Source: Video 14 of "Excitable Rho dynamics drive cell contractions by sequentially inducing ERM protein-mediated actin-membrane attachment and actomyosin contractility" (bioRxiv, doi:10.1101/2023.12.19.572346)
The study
The authors film single human endothelial cells (HT-HUVEC, hTERT-immortalised umbilical vein cells) plated sparsely on collagen, whose edges protrude and retract at random without a directional cue. They compare edge movement with the activity of the GTPase Rho and of proteins that may act downstream of it.

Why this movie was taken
To follow Rho and ezrin, a protein that links actin to the plasma membrane when active, in the same living cell. No drug is mentioned. One cell, three panels. Left ("Membrane", grey): where the RhoB sensor is located. Middle ("Rho sensor"): its FRET/CFP ratio, reporting Rho activity, scaled 0.7 to 1.3. Right ("Ezrin sensor"): ezrin-mRuby3 divided by cytoplasmic miRFP680, an indication of local ezrin activation, scaled 0.5 to 1.5. No colour bar is shown; blue is presumably low and yellow high. Widefield imaging, one frame every 25 s, printed clock 0 to 62 min. Scale bar 20 µm.

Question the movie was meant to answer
How do Rho activity and the ezrin signal relate in space and time to each other and to movements of the cell edge?

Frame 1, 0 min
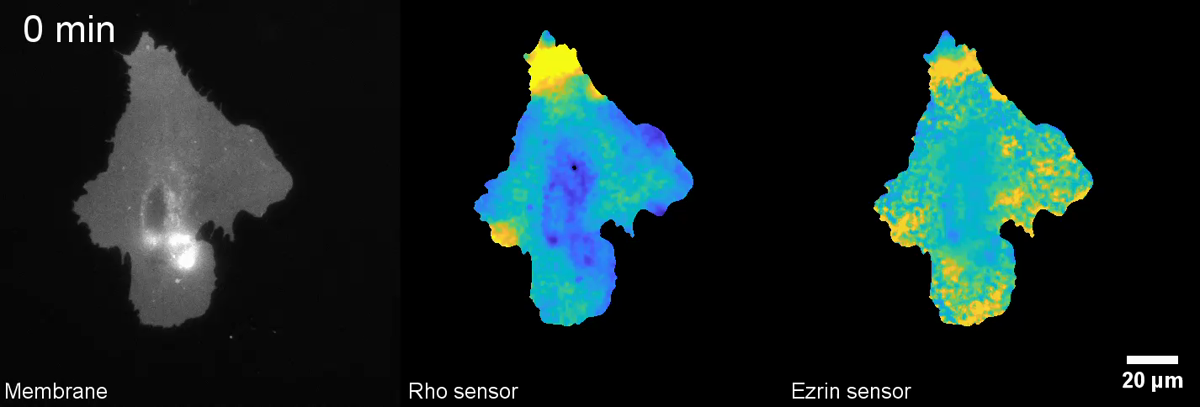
An isolated endothelial cell with no directional cue continually remodels its own edge. Rac- and Cdc42-driven actin polymerisation typically pushes lamellipodia outward, while Rho, through ROCK and myosin II, drives contraction and through formins can also build actin. Ezrin opens when it binds PIP2 and is phosphorylated, then tethers cortical actin to the plasma membrane. Rho signalling can promote this in other cells, so the movie asks whether ezrin follows Rho, and whether either one accompanies retraction or protrusion.

The cell is already polarised into zones. Rho is most active in the narrow end farthest from the nucleus, just behind a small tip where activity is low, with smaller hotspots on the adjacent flank and in a side lobe near the nucleus. The tapered shape and the spiky, probably retraction-fibre-bearing margins suggest contraction at that end, but one frame cannot show motion. The broad rounded lobe has low Rho along much of its rim, as expected of a protrusion.

Ezrin is enriched in the Rho-rich end and side lobe, but also in patches across the broad lobe and the lobe beyond the nucleus, where Rho is only low to moderate. The overlap is therefore partial, and some of the mottling may be ratio noise. The bright perinuclear membrane is probably endosomal RhoB sensor.

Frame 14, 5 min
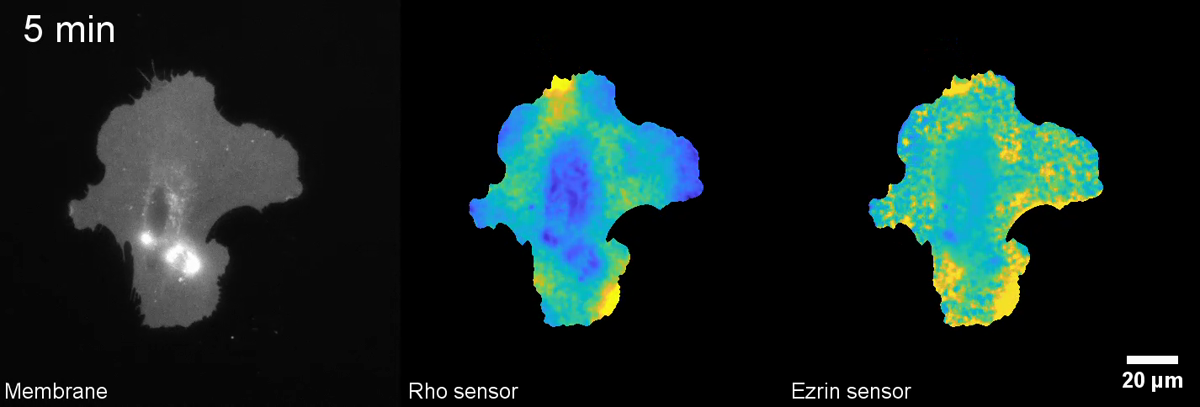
The Rho-rich narrow end is retracting, which supports the earlier suspicion of contraction. Rho was already high there and spread into the low-activity tip by about 1 to 2 min, while the end narrowed. The end then shortened, losing roughly 15 µm overall and leaving thin, probable retraction fibres. ROCK-driven myosin contraction and adhesion release are the likely motors, though neither is imaged. Rho stays high in the shrinking remnant, while low-Rho lobes, probably Rac-driven, push out on both sides of it.

The side-lobe hotspot follows a similar course: its margin pulls in and Rho fades by about 3 min. Meanwhile, a new Rho zone builds from about 2 to 3 min along one flank of the lobe beyond the nucleus, where little retraction is visible yet.

Ezrin stays high in the shrinking end and becomes concentrated in the new Rho zone, consistent with local coupling. However, that lobe was ezrin-rich beforehand, and ezrin remains patchy in the low-Rho broad lobe, so the match is still partial and the order unresolved.

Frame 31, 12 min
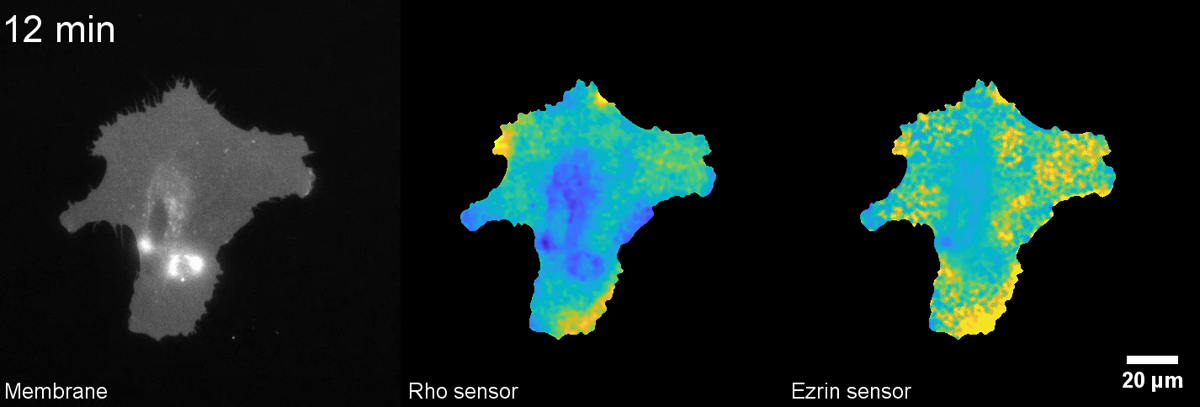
The cell is turning recent protrusions into contracting regions. The low-Rho lobes beside the shrunken narrow end switch state: Rho spreads across that end by about 7 min, concentrates at one lobe's tip by 9 min as it narrows and pulls back, then rises at the other by 11 to 12 min while its flanks draw in to a spiky corner. The broad lobe's low-Rho rim advances slightly, then shrinks away from about 9 min as growth stalls. Rac activity is probably giving way to Rho, though Rac is not imaged.

Beyond the nucleus, the Rho-rich flank now retracts and its knob is absorbed. Beside it, a new low-Rho protrusion fills the notch from about 9 min.

Ezrin rises in the stalled lobes as Rho does and falls in the low-Rho side arm, strengthening the case for coupling. But ezrin stays high at the far lobe's tip at 9 min, when Rho is weak there, before Rho rises again by 12 min. Ezrin may outlast each Rho pulse, or have Rho-independent support.

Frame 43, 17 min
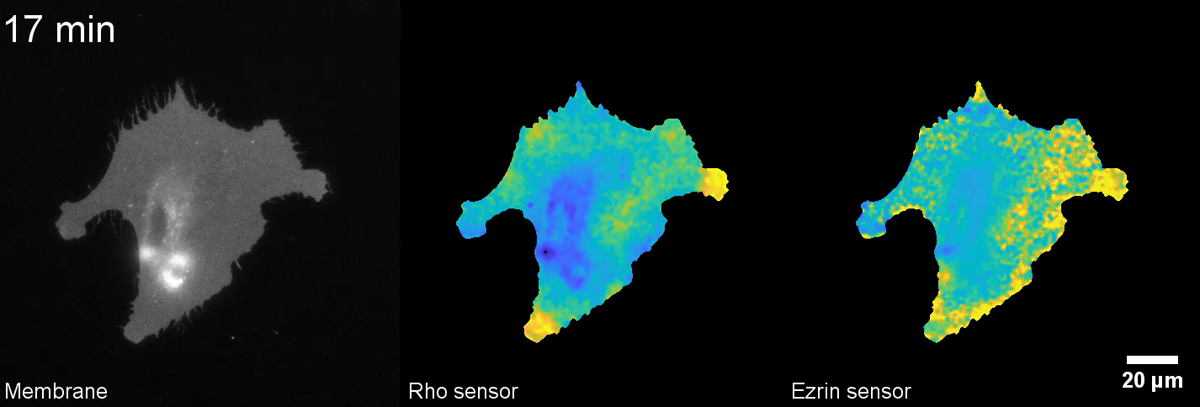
Rho pulses are moving between lobes, and two of them lead to different outcomes. Beyond the nucleus, Rho first lines the lobe's bottom and one flank, then invades its low-Rho corner around 15 min. As the flank pulls in and leaves spikes, the lobe tapers and Rho concentrates at the tip, consistent with ROCK-myosin contraction. The flank beside the old narrow end also retracts, and its Rho fades by about 16 min.

In the broad lobe, a small low-Rho tip advances, then switches to high Rho by about 14 min. It stalls as a knob but has not retracted, perhaps because adhesions still hold it. The notch protrusion keeps spreading with a low-Rho rim, which thins as Rho rises behind it.

Ezrin fills the knob most clearly at 16 to 17 min, suggesting that it lags Rho there. It also persists along the tapering lobe's flank and in the narrow spike after Rho falls, supporting slower decay, although ratios are less reliable at thin edges.

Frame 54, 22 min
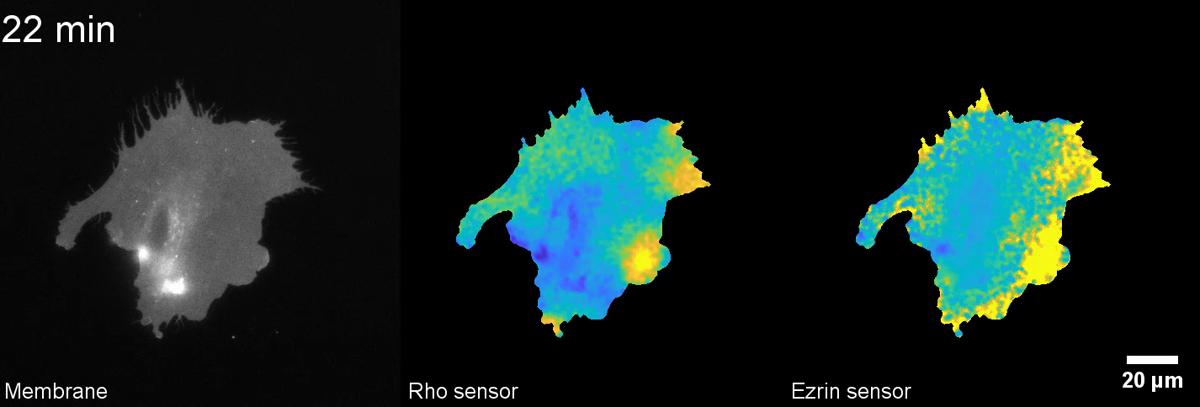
The stalled knob on the broad lobe now gives way. With Rho sustained at its tip, it narrows from about 19 min and collapses into a spiky corner, so its Rho rise preceded retraction by several minutes, perhaps until adhesions yielded. By 21 min Rho has spread back through the lobe. Beyond the nucleus, the Rho-rich tip likewise shrinks to a stub, while a low-Rho protrusion forms beside it.

The notch protrusion advances until about 20 min, losing its low-Rho rim. The diffuse Rho behind it moves toward the edge and condenses into an intense focus by 22 min, with only a small low-Rho cap outside. No clear retraction has followed yet. Another low-Rho protrusion opens beside the nucleus, under the thinning side arm.

Ezrin peaks with this focus. It was already patchily high along that edge by 18 to 19 min, but Rho there was moderately raised by then too, so neither clearly leads. The side arm's tip stays ezrin-poor despite modestly rising Rho, so coupling probably depends on Rho level or local context.

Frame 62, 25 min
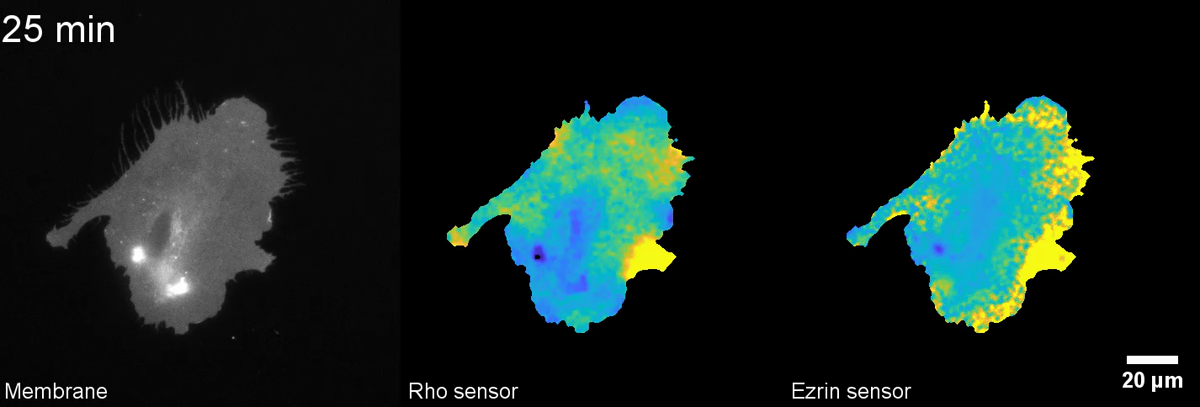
The notch protrusion now switches to contraction. Its Rho focus intensifies, and the low-Rho cap outside still advances slightly until about 23 min. Rho then floods the cap by about 24 min as the flanks pull in to a pointed stub. Ezrin fills the cap at nearly the same time, consistent with tight local coupling, though both signals look saturated.

The broad lobe's spiky corner keeps retracting, leaving fibres, while its Rho spreads inward and becomes diffuse. Beside it, a low-Rho protrusion advances nearly 10 µm, probably Rac-driven; a brief bright membrane line at its edge at 23 min may be a ruffle. Rho also rises modestly along the retracting margin above the side arm.

Beyond the nucleus, Rho fades from the stub by about 24 min as a spreading low-Rho lobe absorbs it.

Ezrin is initially low in the protrusion beside the broad lobe, then becomes patchily high behind the rim by about 25 min. Rho in the same area is climbing too, from very low at 23 to 24 min to about the cell's average by 25 min, while the outermost rim stays poor in both. A modest Rho rise may therefore be enough to recruit ezrin here, although a Rho-independent input remains possible. The side arm's tip shows the reverse: Rho rises, but ezrin stays low.

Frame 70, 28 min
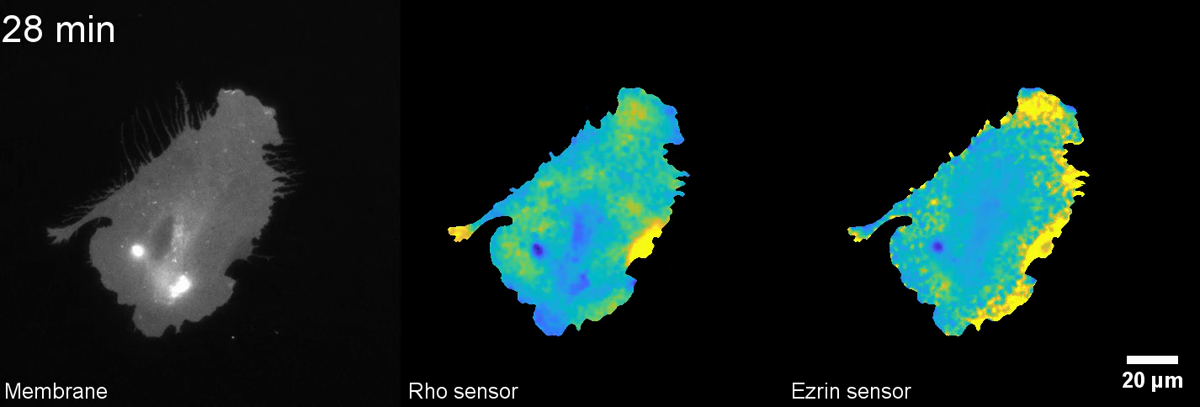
The notch protrusion completes its contraction: its pointed stub is pulled in until only a strip lies along the cell margin, with Rho and ezrin still near saturation. Here Rho outlasts most of the retraction, as expected if ROCK-myosin tension continues until adhesions yield. The side arm also thins as its tip becomes more Rho-rich, yet ezrin there stays low, so the mismatch persists.

The broad lobe's spiky corner loses most of its Rho by about 27 min while ezrin remains high along the spikes, supporting slower ezrin decay. The margin above the side arm likewise retracts, leaving long fibres, as its Rho fades.

Low-Rho protrusions, probably Rac-driven, spread beside that corner, under the side arm and beyond the nucleus. In the first, Rho keeps climbing steadily behind the low-Rho rim and forms a visible patch by 27 to 28 min. Ezrin there comes near its display limit by about 26 min, when Rho is only moderate, and then condenses. Ezrin thus reaches its high level sooner, but Rho had begun rising first, so this could be a sensitive response to Rho rather than ezrin acting ahead of it.

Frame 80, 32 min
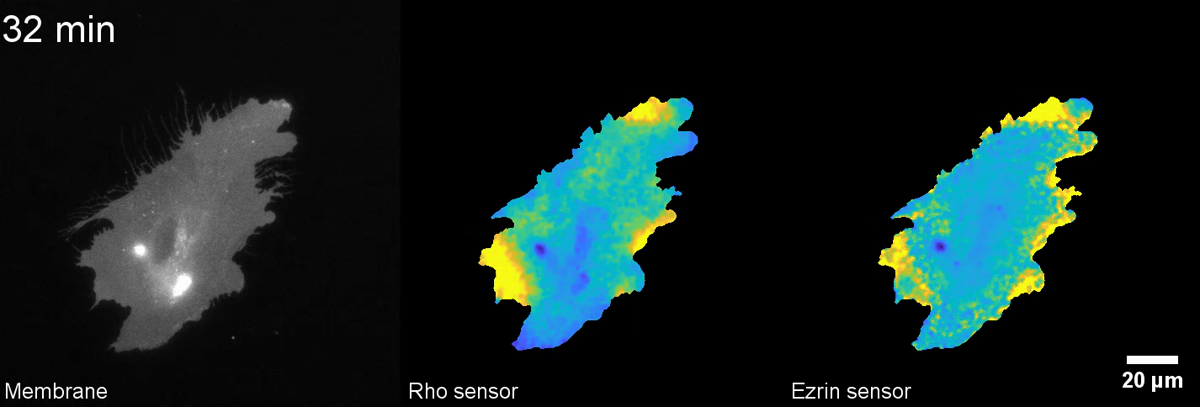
The cell repeats its protrusion-to-contraction switch in the lobe under the side arm. This low-Rho edge still advances while Rho builds diffusely behind it from about 28 to 29 min. Rho then reaches the margin by 31 to 32 min and abruptly saturates, as the tip stalls and the flanks pull in to jagged corners. Ezrin rises in the same area about one minute behind Rho and is still patchy when Rho saturates, as expected if Rho signalling recruits it. The side arm itself shortens to a stub and its Rho-rich tip disappears, with ezrin at the tip rising only late and partly, so retraction there needed no strong ezrin signal.

In the protrusion beside the old spiky corner, Rho condenses to saturation by 30 min and that margin pulls back. Next to it, two low-Rho fingers extend, probably Rac-driven, with ezrin patchy at their edges.

Beyond the nucleus, the low-Rho lobe advances more than 10 µm. Ezrin along its flank is largely lost as the brief Rho strip there shrinks, so ezrin can also decay within minutes; its persistence probably depends on local context.

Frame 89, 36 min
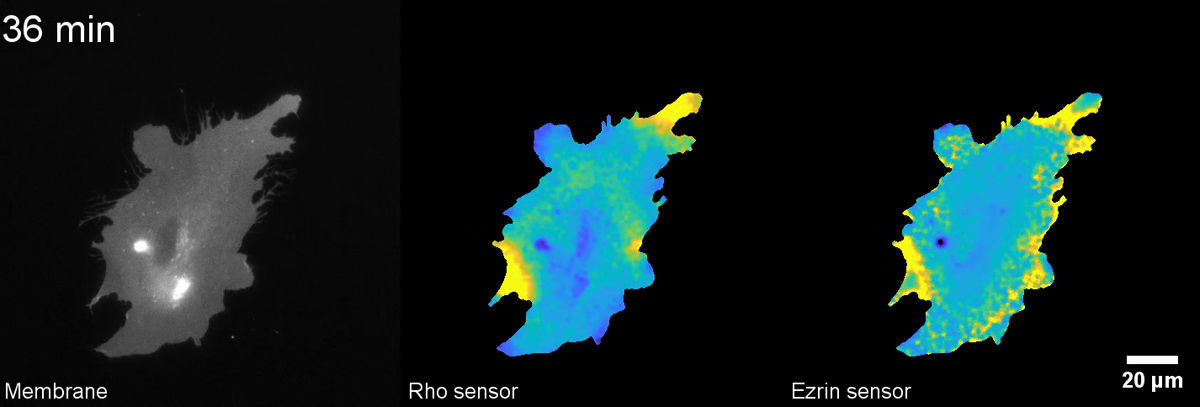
The lobe under the side arm now contracts, completing the switch begun by its Rho surge. Rho stays saturated while the margin pulls in to a concave edge, leaving a pointed corner and a low-Rho knob that thins to a tail, probably held by adhesions. Ezrin there is still patchy at 32 to 33 min and fills in only by 34 to 36 min, so its strongest rise lags Rho's saturation.

In the broad lobe, Rho spreads from the retracting margin along the upper finger, reaching its tip by about 36 min as the finger narrows, then rises in the lower finger. Ezrin follows closely, except at the upper tip. Along the old notch margin, Rho shrinks to a small focus while ezrin persists, again suggesting slower decay.

A low-Rho, largely ezrin-poor lobe erupts from about 34 min on the fibre-fringed margin above the side arm, which retracted earlier, so Rho loss may have permitted renewed, probably Rac-driven, growth. Beyond the nucleus, the spreading low-Rho lobe gains ezrin patches, favouring some Rho-independent recruitment.

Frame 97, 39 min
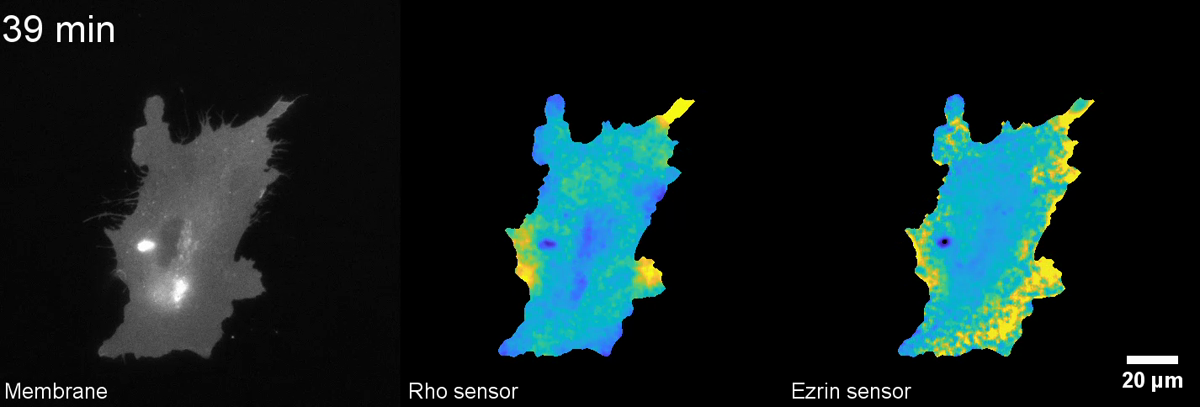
The lobe under the side arm finishes contracting. Its tail disappears and the corner pulls in by about 37 min, probably as adhesions release. Rho shrinks from a saturated zone to a marginal strip, and ezrin thins with it, so here ezrin decays roughly alongside Rho.

At the old notch margin, the remaining Rho focus seeds a new pulse. Rho moves into the adjacent small low-Rho lobe by about 37 min while that lobe still grows, then intensifies by 39 min as its edge turns jagged; clear retraction has not followed. Ezrin was already patchily high there and now intensifies, which again fits reinforcement.

In the broad lobe, the upper finger narrows to a Rho-saturated spike, yet its ezrin partly falls, so high Rho does not guarantee high ezrin. The lower finger shortens.

Low-Rho growth continues, probably Rac-driven. The lobe above the side arm sends out a finger about 10 µm long, ezrin-poor at its tip, while ezrin strengthens across the lobe beyond the nucleus without matching Rho.

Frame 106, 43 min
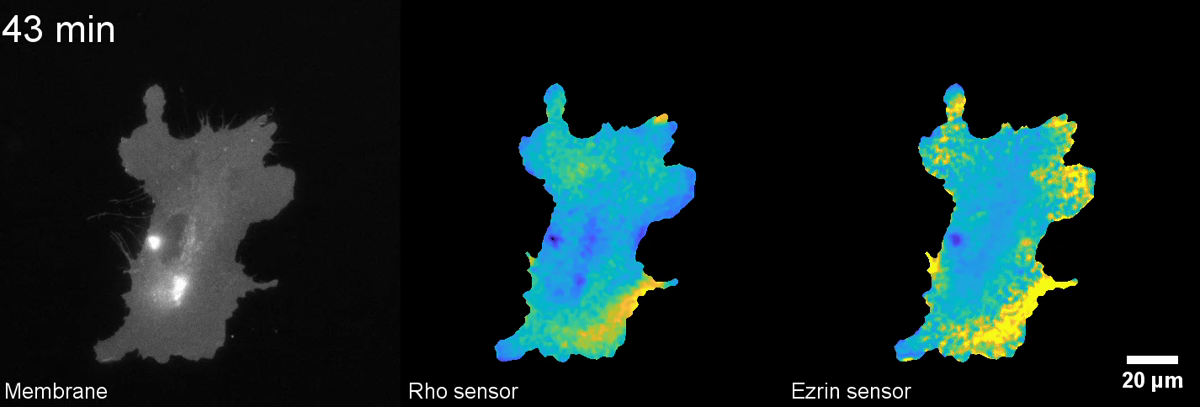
The Rho pulse at the old notch margin now leads to contraction and invades the lobe beyond the nucleus. The small notch lobe pulls in to a thin tail with a low-Rho tip, probably held by adhesions. From about 42 min Rho spreads from its base along the flank, forming a broad band by 43 min that replaces the lobe's low-Rho corner. Ezrin was already high there and intensifies, so this again fits reinforcement; the lobe itself has not clearly retracted.

The broad lobe's Rho-saturated spike shortens by roughly 12 µm as Rho shrinks to a small focus. The margin under the side arm also draws in, losing most of its Rho by 43 min while some ezrin remains at its spike.

Beside the broad lobe's old fingers, a low-Rho protrusion, probably Rac-driven, advances about 10 µm and slows after 42 min. Ezrin fills it patchily while Rho stays low, strengthening the case for Rho-independent recruitment. The lobe above the side arm widens as diffuse Rho builds behind its low-Rho rim.

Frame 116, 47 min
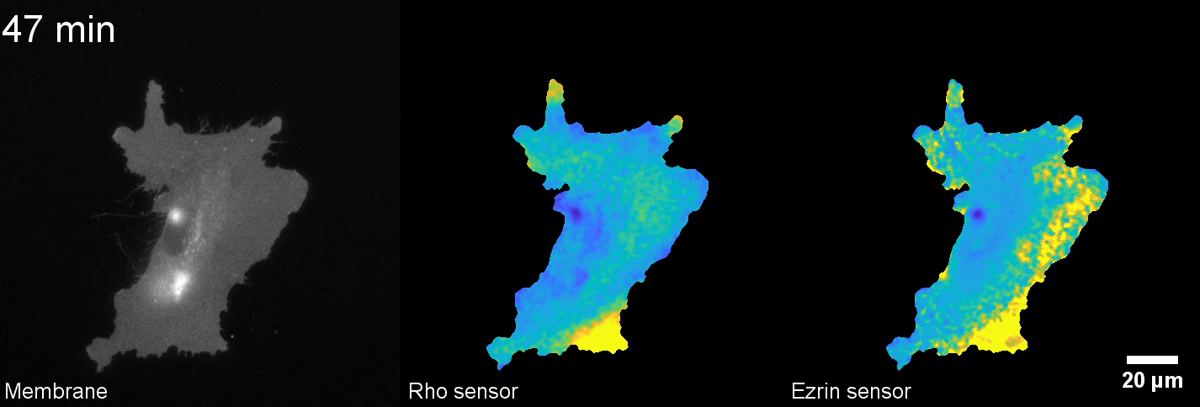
The Rho pulse travels around the lobe beyond the nucleus and settles at one corner. The notch lobe's tail is pulled in by about 44 min, and the flank band then clears as Rho gathers at the corner, saturating by 46 to 47 min. The corner's margin turns jagged and draws in only slightly, so tension is probably building against remaining adhesions. Ezrin, already high there, withdraws from much of the lobe's base and concentrates with Rho, supporting local coupling.

As Rho leaves the flank, a low-Rho protrusion, probably Rac-driven, fills the concavity between this corner and the broad lobe's newer protrusion, making one continuous front. Ezrin spreads along it from about 45 min, including stretches without prior high Rho, so persistence alone cannot explain it. Rho behind the front climbs over the same minutes, but only from low to about the cell's average, so ezrin may respond to modest Rho or have another input.

The finger above the side arm narrows at its base, and Rho rises at its tip by 47 min, with patchy ezrin. This probably marks another switch toward contraction, though shortening is not yet visible.

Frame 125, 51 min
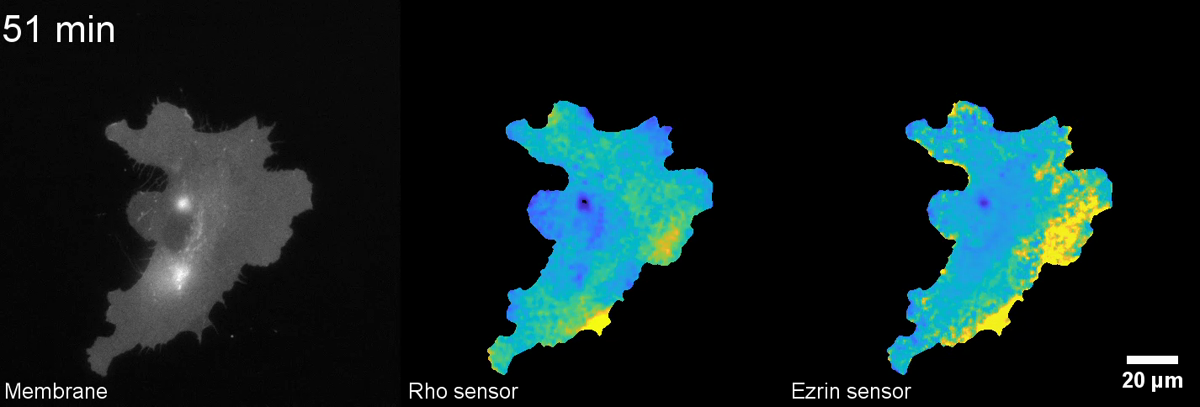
The saturated corner beyond the nucleus now contracts, confirming that its Rho build-up preceded retraction. Its flanks draw in from about 48 min to a small, spiky remnant, probably as adhesions yield to myosin tension. Rho shrinks with it but spreads weakly back along the base; ezrin narrows to a marginal strip in step.

The finger above the side arm shortens and is largely absorbed by about 49 to 50 min, as a low-Rho lobe grows beside it. The broad lobe's Rho-rich spike likewise thins and collapses; its Rho drops by 50 min and low-Rho margin replaces it, while ezrin lingers along the edge. Rho loss again precedes renewed growth, as it does beside the nucleus, where a low-Rho, mostly ezrin-poor lobe fills part of the fibre-lined concavity.

On the broad lobe's side, the front develops its own corner. Rho and ezrin climb there together at first, but ezrin is already strong by about 49 min, when Rho is only moderate; Rho condenses into a focus by 51 min. Ezrin is ahead in level rather than in onset, which fits either reinforcement by Rho or an ezrin response that needs little Rho. No retraction has followed there yet.

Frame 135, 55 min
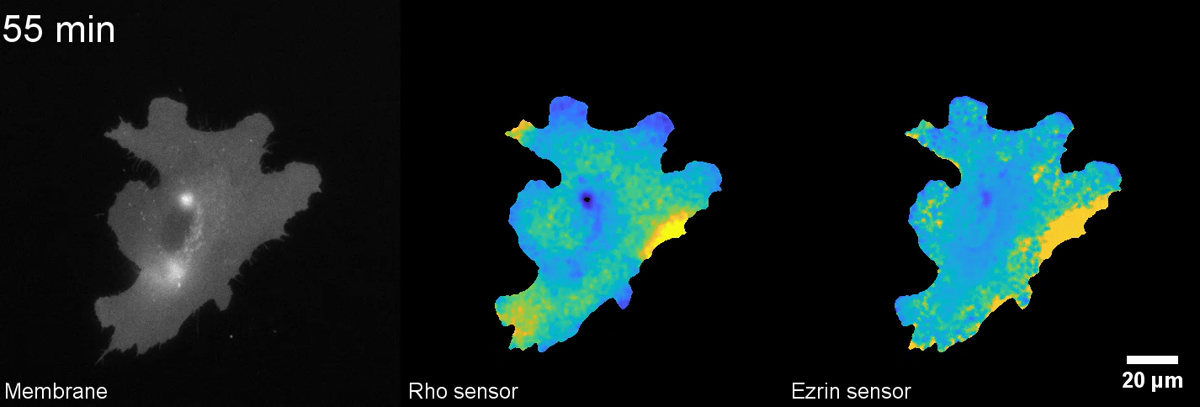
The broad lobe's front corner now retracts, so its earlier Rho build-up preceded contraction here too. Rho intensifies from about 52 min while the corner still bulges, then shrinks with it to a jagged strip by 54 to 55 min, consistent with myosin tension overcoming adhesions. Ezrin, already strong before this Rho surge, also compacts into that strip; its slight dimming by 55 min is shared by the whole ezrin panel, so it does not show real loss.

The tapered tip beyond the nucleus shows the other order. Rho rises there by about 52 min while ezrin is still low; ezrin fills the tip only at 53 to 54 min as it narrows, and the tip is largely pulled in by 55 min. Rho then spreads diffusely through the lobe behind. At the opposite end, a small arm narrows to a Rho-rich spike with only partial ezrin gain.

The previously contracted corner loses Rho by about 54 min while ezrin lingers along its edge, and a low-Rho knob grows beside it. The lobe beside the nucleus advances about 10 µm, probably Rac-driven; by 55 min Rho rises behind its rim and a few ezrin patches appear, possibly beginning another switch.

